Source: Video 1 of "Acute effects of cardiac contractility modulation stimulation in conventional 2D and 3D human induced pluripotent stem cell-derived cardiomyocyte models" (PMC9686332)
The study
The authors apply cardiac contractility modulation (CCM), electrical pulses delivered in the refractory period after each pacing pulse, to human iPSC-derived cardiomyocytes grown as flat monolayers or as 3D engineered cardiac tissues (ECTs), and measure contraction.

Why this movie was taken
It shows one ECT (iPSC cardiomyocytes plus human cardiac fibroblasts in a fibrin/collagen/Matrigel gel, conditioned for 7 weeks) in the 37 °C bath with Tyrode's solution. Single colour view, no fluorescent marker. The tissue lies in line between two parallel platinum electrodes (stated spacing 1.2 mm). One end is attached to a force transducer by a steel wire basket, the other is held by steel wires; which side is which is not stated. Pacing is 1 Hz; a caption in the last frame reads "Recovery post CCM, pacing at 1 Hz". Exact CCM settings, frame timing and scale bar are not given; many frames are duplicates.

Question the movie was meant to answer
How does the tissue's beating compare between pacing alone and CCM stimulation?

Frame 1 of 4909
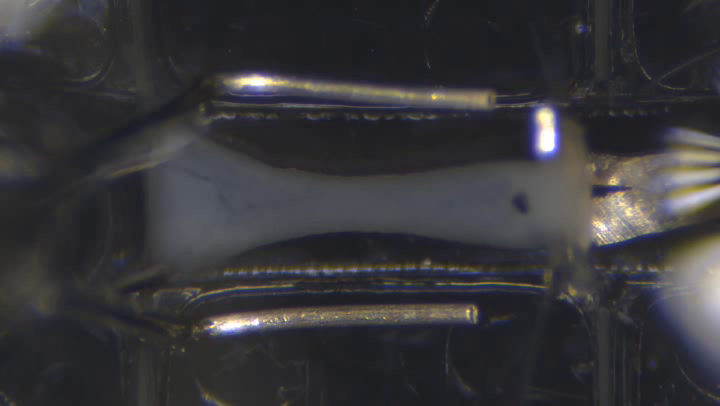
The engineered tissue is a strip of human iPSC-derived cardiomyocytes and cardiac fibroblasts in a protein gel, held at both ends so that its cells must pull against a load. Its opaque body narrows to a smooth waist between broader ends, the form expected when cells, fibroblasts especially, compact a gel anchored only at its ends. That tension generally aligns cardiomyocytes along the strip, so their shortening should add up as axial force on the transducer.

The two platinum electrodes flank most of the strip. At each 1 Hz pacing pulse, the field should depolarize cardiomyocytes, and gap junctions should spread the action potential to the rest, including the end beyond the electrode tips. Calcium entry through L-type channels then triggers sarcoplasmic reticulum release, and myosin pulls on actin until calcium is pumped away. A CCM pulse arrives while the membrane is refractory, so it should not add a beat; it is thought to increase the calcium available to the myofilaments. The experiment asks whether each twitch then becomes stronger or faster.

Here the strip is intact and spans its two holders without slack, so it carries some resting tension. One still cannot show whether it is relaxed or mid-twitch, and no caption identifies the stimulation phase.

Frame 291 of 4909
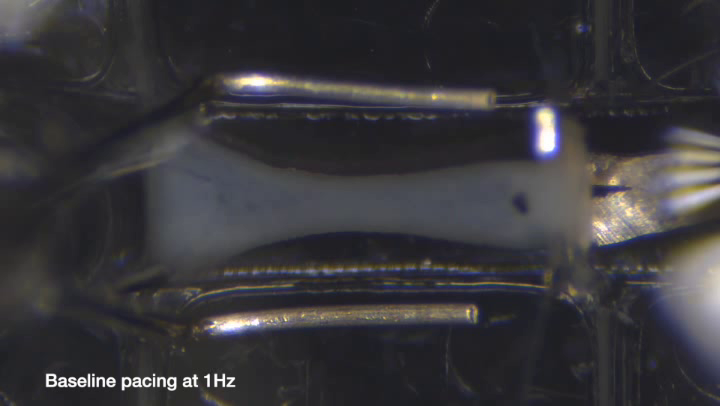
The tissue is beating in its reference state: the caption gives baseline pacing at 1 Hz, and the strip twitches once every 30 frames, so a beat corresponds to about one second of movie. Each twitch draws the dark spot toward the waist by only about 0.2% of the strip's length, and the attached holder is pulled along with it, while a fixed wire beside the strip stays still. The cardiomyocytes therefore work against a stiff but slightly yielding support, so their shortening appears mostly as force, and the holder's small deflection is a rough stand-in for that force.

The twitch is short, about a sixth of a second at half height, and the strip is back near its resting position before the rest of the beat passes. That is the time in which SERCA and the sodium-calcium exchanger should clear calcium and cross-bridges detach; related fibroblast-containing tissues relax by 90% in about 0.16 s [PMC10988518]. Twitches of similar size recur through this stretch, which is the steady state against which CCM can be judged. With no CCM pulse, no gas forms on the platinum.

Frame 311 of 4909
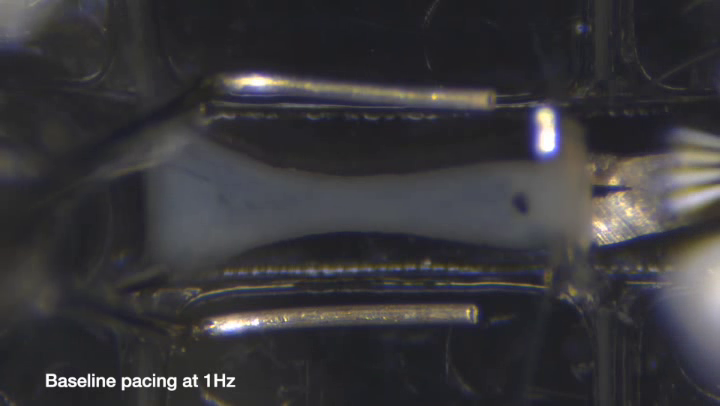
The engineered tissue passes through about one baseline beat here and ends at rest. With one twitch every 30 frames, the contraction should peak a few frames after the start of this stretch; the strip is at its resting position before it and almost back there just after it, and by the end the dark spot and holder have fully returned. The peak itself falls between the views.

This suits a brief twitch followed by a long diastole, in which calcium has been pumped back into the sarcoplasmic reticulum or exchanged out of the cell and most cross-bridges are detached. The return to the same resting length shows no tension carried over from beat to beat at 1 Hz. The glare that spreads beside the holder lies outside the tissue and is not a contraction.

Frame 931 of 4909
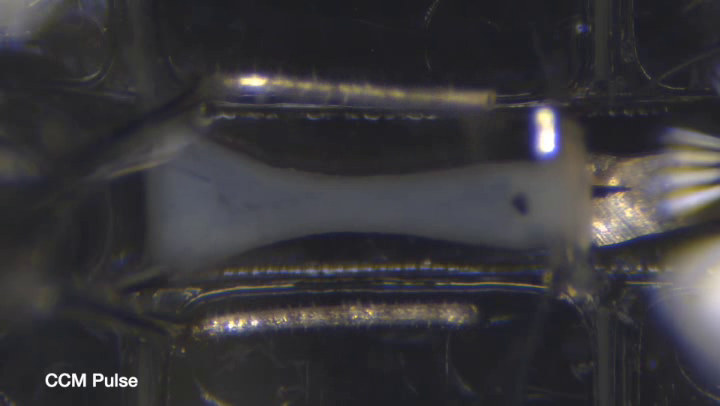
The tissue passes from steady baseline beating to CCM, and its first beats with the extra pulse are not yet clearly stronger. Through the rest of baseline, the dark spot and holder move toward the waist once every 30 frames by a nearly constant amount, as expected when calcium entry and release balance reuptake and extrusion. The "CCM Pulse" caption then appears, and at the next beat both platinum electrodes turn rough and beaded, probably with fine gas from electrolysis of the Tyrode's solution. Much more charge therefore crosses the bath than during pacing alone.

The holder moves in that first CCM beat as far as in a baseline beat, and the second and third look close to baseline at the moments seen. The gas appears when the strip is already near its peak shortening, so the pulse seems to reach cells whose contraction has begun and whose membrane should still be refractory. No extra beat follows it. A first pulse that late may change mainly the calcium available to later beats. The strip returns to rest after each twitch, so no contracture is seen. Electrode reactions could also alter local pH or oxidants.

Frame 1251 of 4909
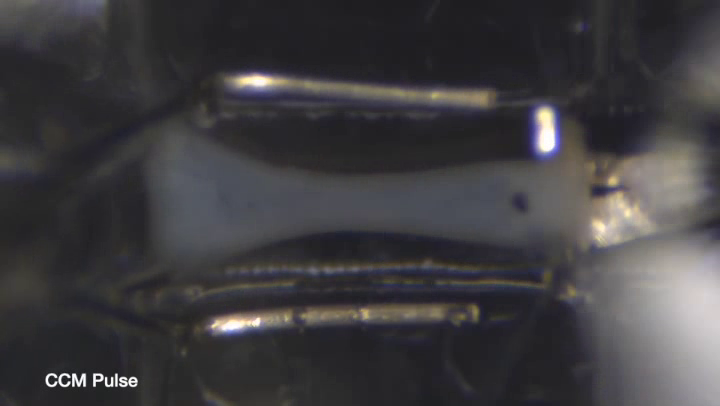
The tissue's beats now grow stronger over successive CCM pulses. By the fourth CCM beat the holder is pulled about 1.4 times as far as at baseline, by the seventh about 1.7 times, and by the tenth about 1.8 times. The dark spot follows the same course. Beats still come every 30 frames, so CCM raises the size of the twitch without adding beats. This gradual climb is what loading of the sarcoplasmic reticulum would give: each pulse lets a little more calcium in, and later beats release it. In isolated rabbit myocytes CCM instead enlarged the first beat and then faded [PMC4246583], so this tissue behaves differently. Slow build-up of an electrode product or of an adrenergic signal could also produce the climb; calcium is not visible here.

Both electrodes bead with gas at every beat seen. In each cycle the strip starts to move while the platinum is still clear, gas appears near peak shortening, and most has cleared about a third of a second later, leaving a few larger bubbles. The strip relaxes to its resting length between beats, so the stronger twitch comes without contracture. At the end it is starting another contraction as a blur, probably at the bath surface, spreads beside the holder.

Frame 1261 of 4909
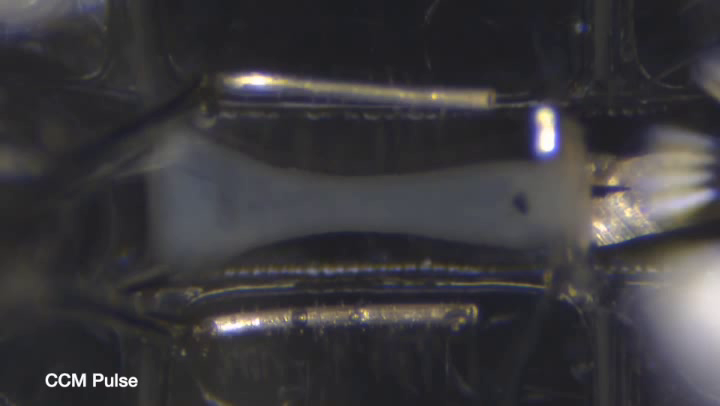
The engineered tissue passes through one CCM-strengthened beat and ends it relaxed. It was beginning to shorten at the start of this interval, and by the end the dark spot and holder are back at rest, less than a third of a second later. The peak falls between the two views, so its size is not seen here, but the full return shows that cardiomyocytes loaded by CCM still relax completely within the beat. That argues against the extra calcium slowing its own removal enough to leave tension behind.

Fine gas still streams off the platinum, the remains of a pulse delivered between the two views, and a few rounded bubbles stay on one electrode. As the view beside the holder clears, the tissue has not been displaced with the blur, which supports a passing disturbance of the bath surface and not the cells pulling harder on their holder.

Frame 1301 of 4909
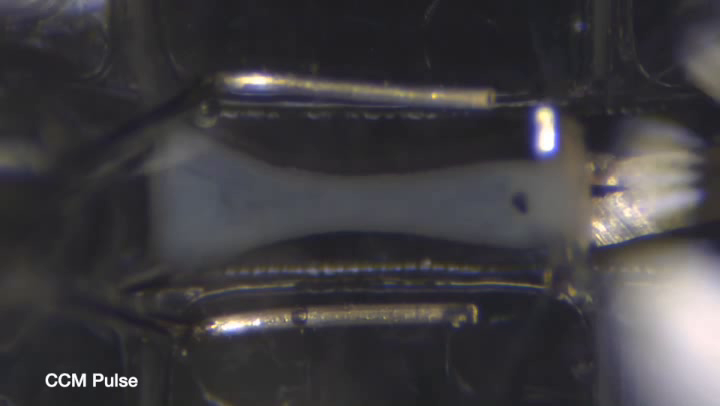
The tissue goes through one more CCM beat, caught on its falling phase. When both platinum electrodes are heavily roughened by gas, the dark spot still lies displaced toward the waist, and it has returned to rest by the next view. The time order matches the earlier CCM beats: the strip contracts, gas appears near the peak, and the strip relaxes as the gas clears. The charge is therefore delivered in a short burst while the cardiomyocytes hold high calcium and should be refractory, and it triggers no second twitch.

The lock between twitch and burst also shows that the cells are captured, because a spontaneous rhythm would drift relative to the pulses. The blur beside the holder returns before the gas does, so the burst did not start it; a disturbance of the bath surface remains likely. It also smears the holder, so the size of this beat is less certain than that of its neighbours.

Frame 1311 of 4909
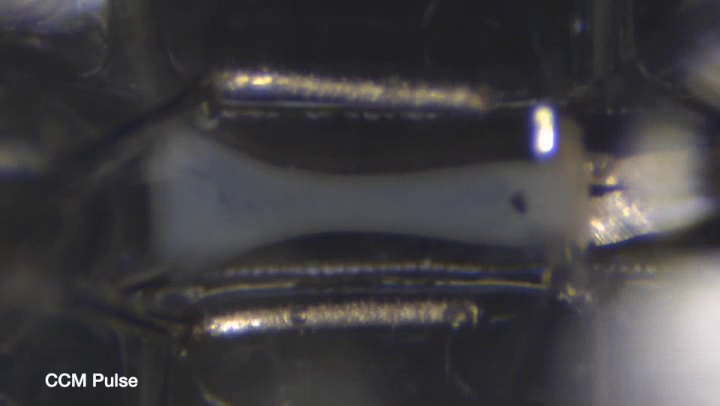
The tissue is at the height of a CCM beat. The dark spot has moved toward the waist by nearly 0.4% of the strip's length, about twice the baseline twitch, and the holder is pulled with it. At this moment cytosolic calcium should have just peaked, and the number of attached cross-bridges is near its greatest. The doubled pull is the inotropic effect that CCM is meant to produce, and it is seen in both tissue and holder, so it is not a local distortion beside the spot.

Both platinum electrodes are beaded along their length, so a CCM pulse has just crossed the bath. It follows the previous pulse by one beat, which confirms one delivery per paced beat. The similar coating on both electrodes suits a biphasic pulse, although opposite electrode reactions can each make gas.

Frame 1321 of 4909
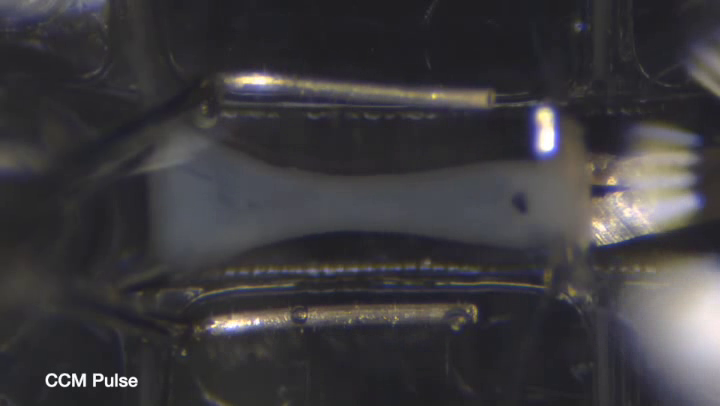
The tissue has just relaxed. Within about a third of a second of peak shortening, the dark spot and holder have moved almost all the way back from the waist, leaving only a small residue of the displacement. The cardiomyocytes have therefore removed calcium, mainly through SERCA and the sodium-calcium exchanger, fast enough to undo a twitch twice the baseline size in roughly the usual time. That fits a stronger calcium release with preserved reuptake, although calcium itself is not seen.

The beaded gas has left both platinum electrodes, apart from the few rounded bubbles seen before, so the field is presumably off. The strip begins its long rest before the next pacing pulse, with no sign of an extra beat triggered by the CCM pulse.

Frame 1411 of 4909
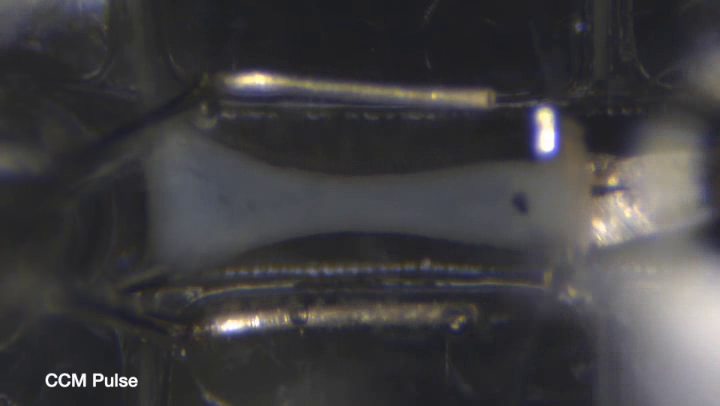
The tissue keeps beating strongly, with one CCM pulse per paced beat. Three beats pass, and each brings a burst of gas on both electrodes. The last is caught at its peak, with the dark spot and holder drawn toward the waist about 1.7 to 1.9 times as far as at baseline. One beat is seen starting while the platinum still carries no fresh gas, and another is seen relaxing while gas is heavy. Folded together, these views confirm that contraction begins before the burst becomes visible.

That order matters for mechanism. Most of the calcium that drives a given twitch has probably been released by the time the gas shows, so the pulse may act largely by altering the end of the calcium transient, or what is stored for the following beat. The visible gas must lag the pulse somewhat, so the true delay could be shorter. The strip returns to rest between beats. The holder blurs briefly at the end while the relaxed tissue stays in place.

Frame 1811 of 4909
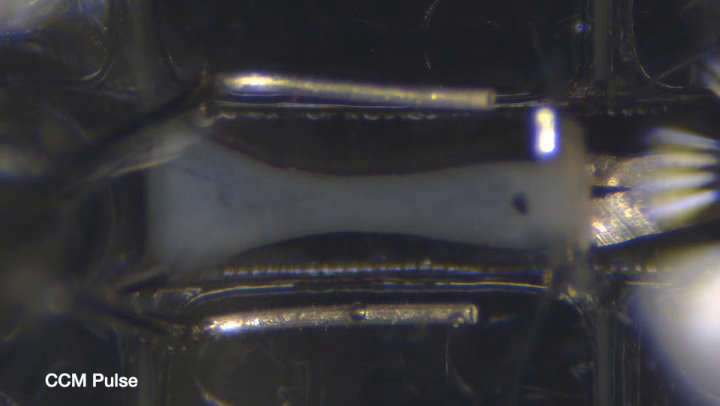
The engineered tissue settles into a stable, stronger beat. Over about 13 beats the holder is pulled close to twice as far as at baseline, with little change from beat to beat, so the earlier climb has nearly levelled off. A plateau is expected once larger calcium release drives more extrusion through the sodium-calcium exchanger and balances the extra entry. It also shows no fading, unlike isolated rabbit myocytes, in which CCM shortening fell below control over tens of beats [PMC4246583].

The twitch keeps its interval and its place within the 30-frame beat, and the strip relaxes fully between pulses, so the gain is in twitch size and not in rate or resting tone. Both electrodes gas with every beat, after contraction has started. The larger bubbles on one electrode disappear, then new ones appear and enlarge, probably as gas from successive pulses merges; the twitch does not visibly change with them.

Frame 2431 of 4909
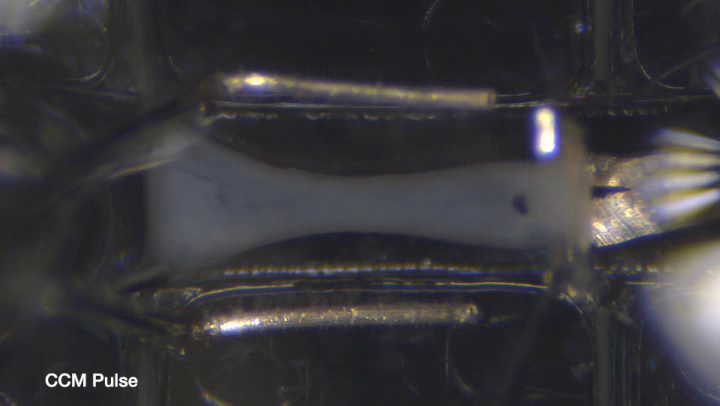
The tissue holds its CCM-strengthened beat at about twice the baseline size. The holder's pull creeps up slightly from the preceding stretch, and the dark spot moves by about 0.35% of the strip's length at each twitch. Twenty or so more beats thus pass without fatigue or fading. The cardiomyocytes are probably cycling more calcium each beat while clearing it fully, because the strip comes back to its resting position every time.

Folding the beats together shows the order clearly: the strip starts to shorten with clear platinum, heavy gas appears near peak shortening, a lighter coat remains as the strip relaxes, and only fine residue is left when it is at rest, as in the current view. One pulse falls in each beat, and none is followed by a second twitch, which fits delivery while the membrane is refractory. A large bubble leaves its electrode, probably by detaching, with no visible effect on the twitch.

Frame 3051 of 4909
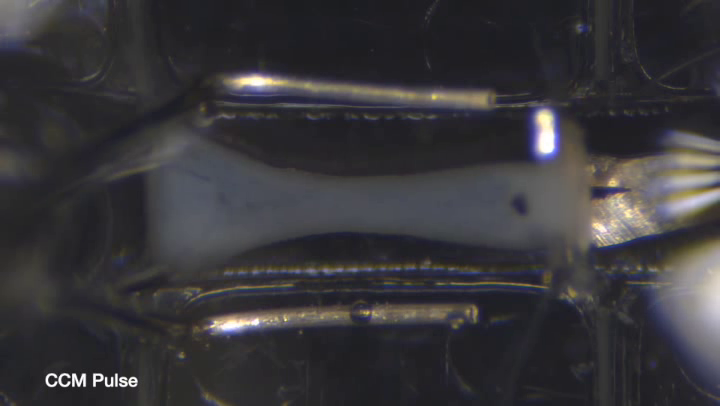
The tissue keeps the stronger beat throughout this stretch of CCM. The holder is pulled a little over twice as far as at baseline, much as in the preceding stretch, so the effect has reached its plateau and lasts for dozens of beats. Every twitch falls at the same point in the 30-frame beat, and the resting position does not shift, so tone, rate and capture all stay constant while force rises.

The current view catches a new contraction already under way while both electrodes still lack fresh gas. Excitation therefore comes from the pacing pulse, with the CCM pulse apparently arriving after shortening has begun. Both electrodes gas at every beat seen. One larger bubble grows and another leaves, so electrolysis continues, and a chemical influence on the cells, through pH or oxidants, remains possible alongside a direct electrical one.

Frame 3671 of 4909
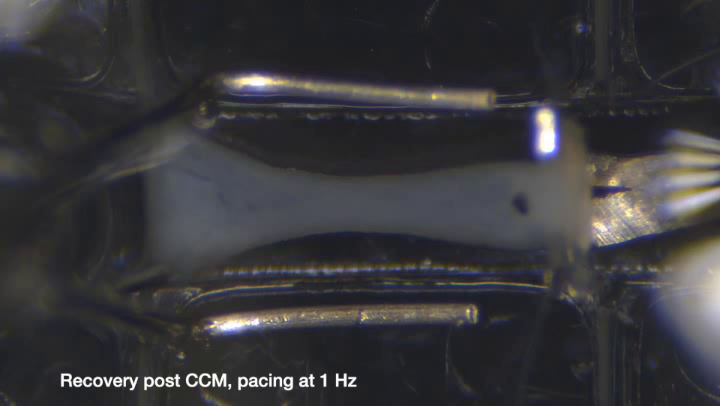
The tissue loses its CCM pulses and its beat begins to weaken, but not at once. For most of this stretch the plateau continues at about twice the baseline pull, with gas at every beat. The gas then stops, one beat before the recovery caption appears. That first beat without a pulse is as strong as those with CCM, and the next also starts strongly. By the fourth, the holder's pull is down to about 1.5 times baseline.

The carry-over shows that the pulse is not needed in the same beat to strengthen it. The cardiomyocytes keep a memory of earlier pulses, most simply as calcium stored in the sarcoplasmic reticulum, which ordinary pacing then drains over several beats. An adrenergic signal or an electrode product fading from the bath could give a similar decay. It also rules out gas on the electrodes as the source of the measured motion, because the strong beat persists when the platinum is clear. Resting length stays the same, so no tone was being held during CCM.

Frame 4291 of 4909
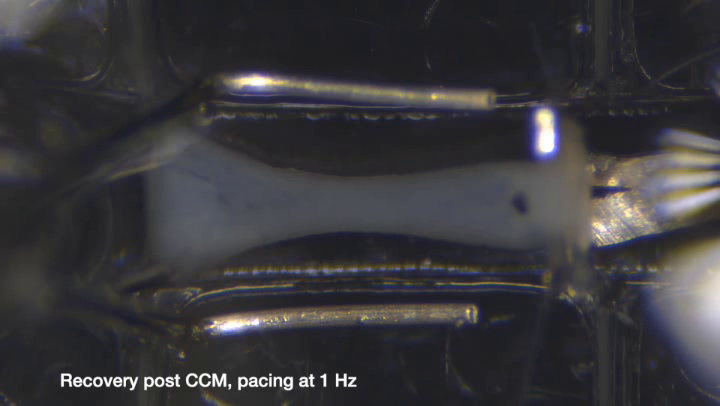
The tissue's beat declines further toward baseline under pacing alone. The holder's pull falls from about one and a half times the baseline value to about 1.3 times within the first ten or so beats after CCM, and then holds near 1.25 times for the rest of this stretch. The dark spot shows the same course. A quick fall followed by a small remaining gain would fit cells extruding most of their extra calcium and keeping a little of it, or a slower second influence; one tissue cannot separate these.

The beat keeps its 1 Hz interval, but the twitch comes about one frame, or roughly 40 ms, earlier in the 30-frame cycle than during CCM. That could be a change in stimulator or video timing, and need not be faster excitation. Both electrodes stay clear at every point of the beat, which ties the heavy gassing to the CCM pulses. The strip and holder creep together toward the waist by less than one baseline twitch, too little to distinguish slow tone from drift.

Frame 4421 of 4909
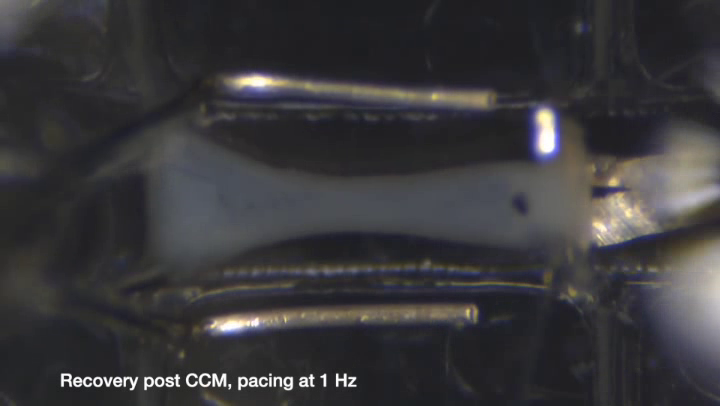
The tissue goes on beating once per second in recovery, near its baseline strength. The four or so twitches here pull the holder about 1.2 times as far as at baseline, not distinguishable from the preceding stretch, so most of the CCM gain is gone and what is left is stable. Relaxation is complete between beats. Paced calcium release and reuptake therefore continue unharmed after some 90 CCM pulses and the gas they produced.

Both electrodes stay free of fresh gas. The holder blurs at the end, as it did at baseline, so CCM is not needed for that disturbance. The image also softens over the broad far end, but the strip is at rest there and is not displaced with it; a change in the bath surface remains the likely cause.

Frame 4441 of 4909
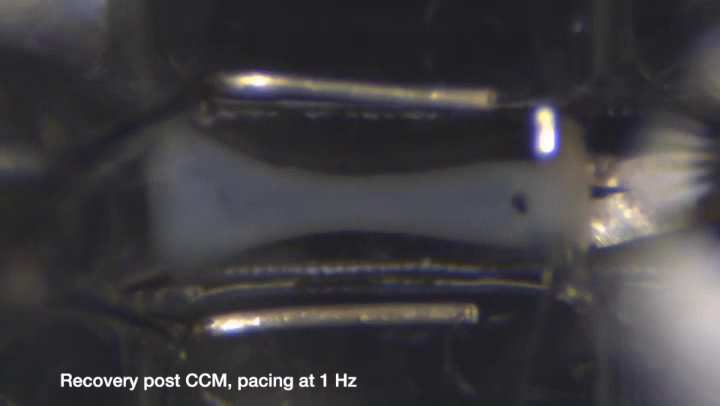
The tissue probably completes one recovery beat here, but the disturbance of the view hides its size. The strip is at rest before the expected contraction. In the last view, shortly after the expected peak, the dark spot seems to be displaced toward the waist, but the holder does not move with it. Since the two have moved together in clear beats, this shift cannot be trusted as a twitch.

The blur beyond the holder spreads while the strip keeps its form, and it outlasts any single contraction. It therefore still fits a disturbance of the bath surface and not cells pulling on their support. Both electrodes stay free of fresh gas, as expected with pacing alone. No delayed contracture is evident.

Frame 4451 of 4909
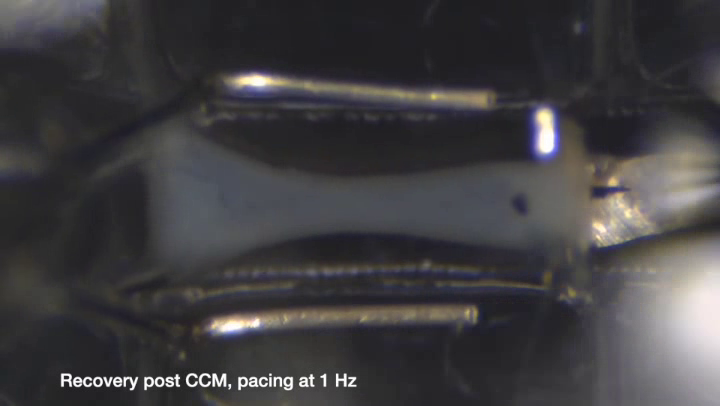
The tissue is at rest between two recovery beats. These views fall after one expected twitch and well before the next, so little shortening is expected, and the strip keeps its resting form. At this point in the beat, calcium should have been returned to its stores and most cross-bridges should be detached.

The broad far end, soft in recent views, becomes sharper again as the disturbance of the bath surface passes, so that softening was optical and not a loss of tone there. Small apparent shifts of the dark spot and holder remain while the view settles and cannot be read as tension. The platinum shows no fresh gas, consistent with pacing alone.

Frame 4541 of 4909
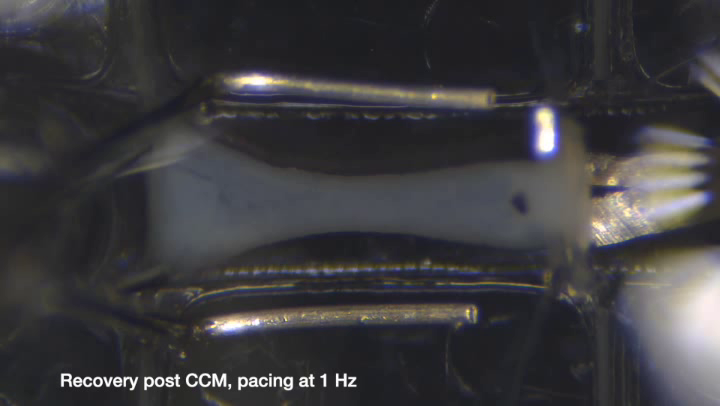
The tissue beats three more times under pacing alone, at close to its earlier recovery strength. Two of the twitches are caught near their peak, with the dark spot and holder drawn toward the waist together by slightly more than at baseline, and the third is seen already relaxed. The cardiomyocytes therefore still follow the 1 Hz pacing and relax fully between beats, and the passing disturbance has not changed their contraction.

The blur beside the holder returns and clears again. It is present in both contracted and relaxed views, and absent from others, so it is not driven by the beat; this fits the bath-surface disturbance suggested earlier. The outline of the far end appears shifted since the disturbance began, as after the similar event during CCM. That is probably refraction at a changed bath surface and not real movement of the strip. No fresh gas forms on the platinum.

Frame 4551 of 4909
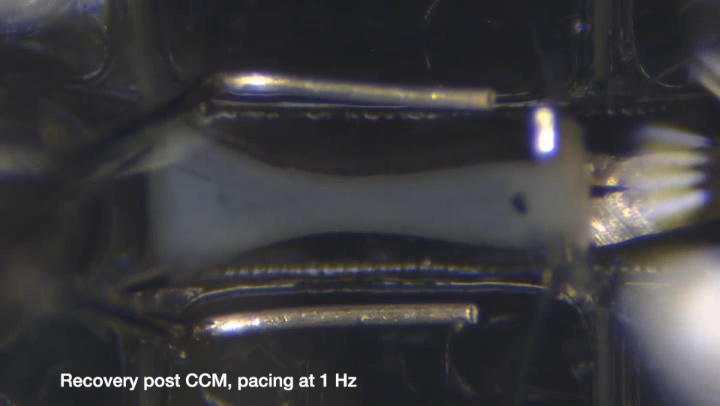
The tissue moves from rest into a contraction. At the start of this short stretch the dark spot and holder are at their resting positions, and in the last view both are drawn toward the waist, by somewhat less than a full baseline twitch. Recovery beats now peak slightly earlier in the 30-frame cycle than beats during CCM, so this view probably catches the strip just past its peak, as calcium falls and cross-bridges begin to detach.

The motion matches earlier recovery beats in direction and size, and no extra pulse or gas accompanies it, so an ordinary paced action potential is enough to drive it. The blur beside the holder comes and goes within a few frames while the tissue follows its own course, again fitting a bath-surface disturbance.

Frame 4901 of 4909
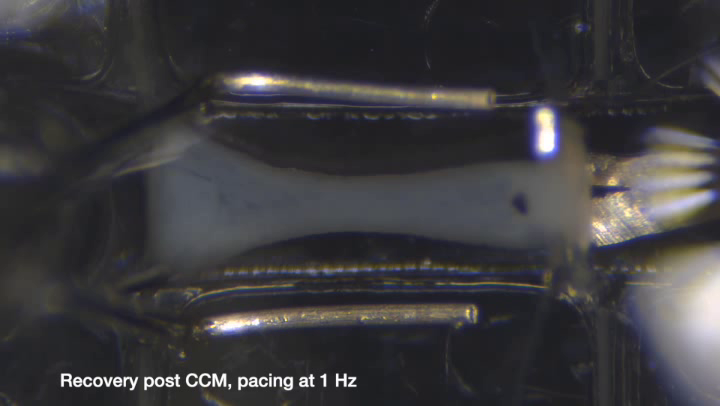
The tissue ends the recording beating at 1 Hz, with a twitch close to its baseline size. The holder is pulled about 1.1 times as far as before CCM, and the dark spot moves by the same amount as at baseline within measurement error. The gain that CCM produced has therefore almost entirely reversed within about 45 seconds of the last pulse. This argues that the pulses acted through something the cells or bath can undo, such as extra stored calcium or a short-lived signal, and not through lasting damage or a trend of the tissue to strengthen by itself.

The strip relaxes fully between these last beats and shows no contracture. The platinum stays free of fresh gas. Across the recording, CCM changed the size of each twitch without changing its rate or resting length. What the movie cannot give is calibrated force, or the calcium transient behind it; the holder's deflection is only proportional to force if the support is elastic.

